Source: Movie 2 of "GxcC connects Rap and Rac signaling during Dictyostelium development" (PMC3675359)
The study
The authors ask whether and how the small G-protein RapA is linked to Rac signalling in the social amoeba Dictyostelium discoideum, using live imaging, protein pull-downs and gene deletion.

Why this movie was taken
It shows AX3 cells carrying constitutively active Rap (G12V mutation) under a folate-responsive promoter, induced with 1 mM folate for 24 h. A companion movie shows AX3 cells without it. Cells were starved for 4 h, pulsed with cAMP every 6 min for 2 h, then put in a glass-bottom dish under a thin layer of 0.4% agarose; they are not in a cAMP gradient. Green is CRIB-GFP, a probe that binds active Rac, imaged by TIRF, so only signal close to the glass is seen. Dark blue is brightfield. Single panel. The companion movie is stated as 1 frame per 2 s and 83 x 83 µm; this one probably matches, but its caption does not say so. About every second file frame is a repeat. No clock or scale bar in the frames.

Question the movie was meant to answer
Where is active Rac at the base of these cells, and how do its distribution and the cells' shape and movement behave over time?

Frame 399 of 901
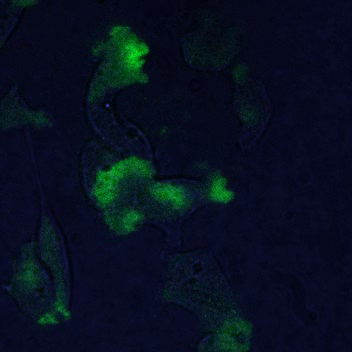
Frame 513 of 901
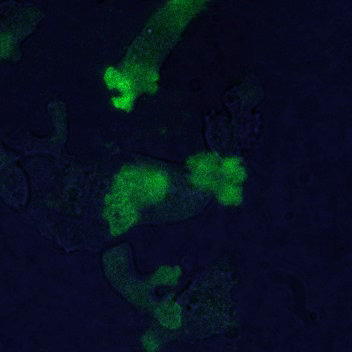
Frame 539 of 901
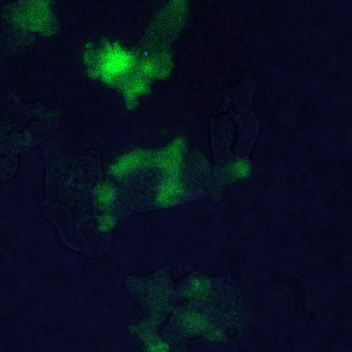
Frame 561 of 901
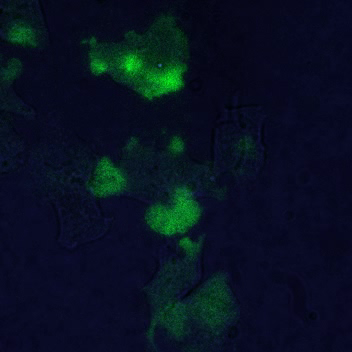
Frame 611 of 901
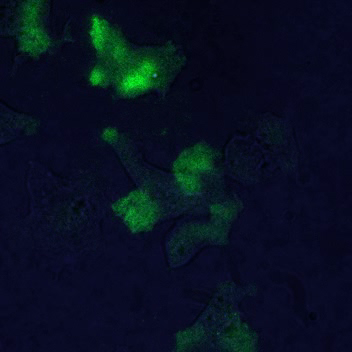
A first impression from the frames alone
Two cells tear in two within one short movie. Seen: both become dumbbells joined by long dim threads that part, and separated pieces can reactivate Rac. Two events among few cells in about 15 min is notable. Known: competing fronts can divide large multinucleate Dictyostelium cells by traction. Inference: persistent Rap may raise the chance through adhesion, cell size or weaker front competition, and repeated tearing could offset failed cytokinesis. Nuclei are unlabelled, so late cytokinesis or fragments without nuclei remain possible.

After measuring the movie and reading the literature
Two large amoebae come apart in two
In a 15-minute movie of amoebae with a permanently active Rap protein, two large, spread cells were each drawn out into a dumbbell joined by a thread that then parted, and both pieces kept crawling; what pulled them apart was not tested.

What cannot be tested comes first: nuclei, mitosis, myosin II and traction are not recorded, and no size-matched control exists. What follows is two events in one movie.

Both partings are real. At the left edge, a ribbon-shaped cell (281-315) becomes a dumbbell at about 325-335; its thread is unbroken in brightfield to about 427 and broken or lost by 431-439. In the centre, one sheet (741-771) has a narrow neck by about 789 and a thread until about 867-879, and the pieces are apart at 887-901. With the companion's timing each takes about 90-100 s. In event 2 the footprint is roughly shared: 288-360 µm2 before, 283-324 after. In event 1 the mother is cut by the border and the pieces differ in basal probe level, so shared cytoplasm rests on the continuous body and thread. The larger piece makes strong Rac patches in 2 of 2, the smaller only weak ones.

A tempting third event failed: a separate small cell had entered the overlap by 111-119, so overlap can mimic tearing here.

The likeliest explanation is cytofission, in which large spread cells split as their ends crawl apart. The mothers exceed the wild-type median footprint of 138 µm2 about 2-2.6 fold, and no rounding or symmetric furrow is seen. The source describes flat, adhesive, multi-protrusion cells but no tearing. This splitting is established for multinucleate myosin II-null cells.

Several results restrain the claim. Strong Rac at both ends during necking was seen in 0 of 2, so a contest of two strong Rac fronts is not shown. A bright cell of about 410 µm2 did not part while in view, so size is not sufficient. Footprint may reflect flattening rather than volume. One study counts about one nucleus per cell in RapA-mutant strains, while citing another that found RapA-CA cells multinucleate. Late cytokinesis remains possible.

In event 1 a neighbour slides across the thread as it parts, resembling midwife scission; in event 2 none crosses it.

That persistent Rap promotes tearing is untested: 0 events in about 45 companion cell-minutes, where about 0.6 would be expected, is uninformative. A nuclear label, with tearing scored per cell-hour in RapA-CA cells and equally large controls, would decide it.

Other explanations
1) Late cytokinesis after mitosis, about 18%. For: dumbbell, thread and roughly shared area in event 2. Against: no rounding seen, irregular mothers, unequal pieces (about 180 and 110; about 200 and 90 µm2), cells starved 6 h. The deciding test, a nuclear or spindle label, cannot be run.

2) Two overlapping or adhering cells coming apart, about 10%. For: it is what the apparent third event proved to be, and in event 1 the basal green differs between the pieces. Against: one continuous body in brightfield and green beforehand, and a single drawn-out thread, in 2 of 2.

3) Shedding of pieces without nuclei, about 6%. For: the smaller piece makes only weak Rac patches in 2 of 2. Against: pieces are about 65-165% of the wild-type median footprint and crawl. Not testable without a nuclear label.

4) Imaging artefact, about 1%. Against: thread and separation are seen in brightfield, independent of TIRF.

A modifier, not a rival: the crossing neighbour may have helped cut event 1 (1 of 2 events; about 35%; could be chance in a crowded field). In event 2 none crosses the thread, although a neighbour touches the right piece.

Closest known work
Nearest opened: PMC5735089, which recounts traction-mediated cytofission: large multinucleate myosin II-null Dictyostelium on a substrate divide into fragments, often in interphase. Same: large adherent cells splitting into pieces. Differs: myosin II-null, nuclei known. What is left as new: two filmed examples in RapA-CA cells with an active-Rac probe.

PMC8370755 (opened): finds about one nucleus per cell in strains expressing RapA mutants (against the multinucleate reading), but cites Plak et al. 2014 for multinucleate, cytokinesis-defective RapA-CA cells. Plak 2014 was not found in the open collection and may already show such events.

PMC6562445 (opened): midwife cells cut the bridge between mitotic daughters; resembles the end of event 1.

PMC2645504 (abstract opening only): model of locomotion and cytofission; not RapA.

Flemming 2020 on wave-driven fission: recalled from memory, not found or read.

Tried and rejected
- Third tear at 185-235: rejected; a separate small cell enters the overlap by about 111-119 and leaves later.
- Fourth at upper left (805-901): two neighbours in contact, separate at 805-811.
- Automated neck width: not specific in event 1 (reads narrow before the neck forms); used only as support in event 2.
- Whole-frame segmentation merged touching cells; one area run crashed, and gave an event 1 value of 475 µm2 at 317 that is inconsistent with 256-351 in neighbouring frames. Areas come from hand-set boxes.
- Shared cytoplasm by probe level: weak support in event 2, not supported in event 1.

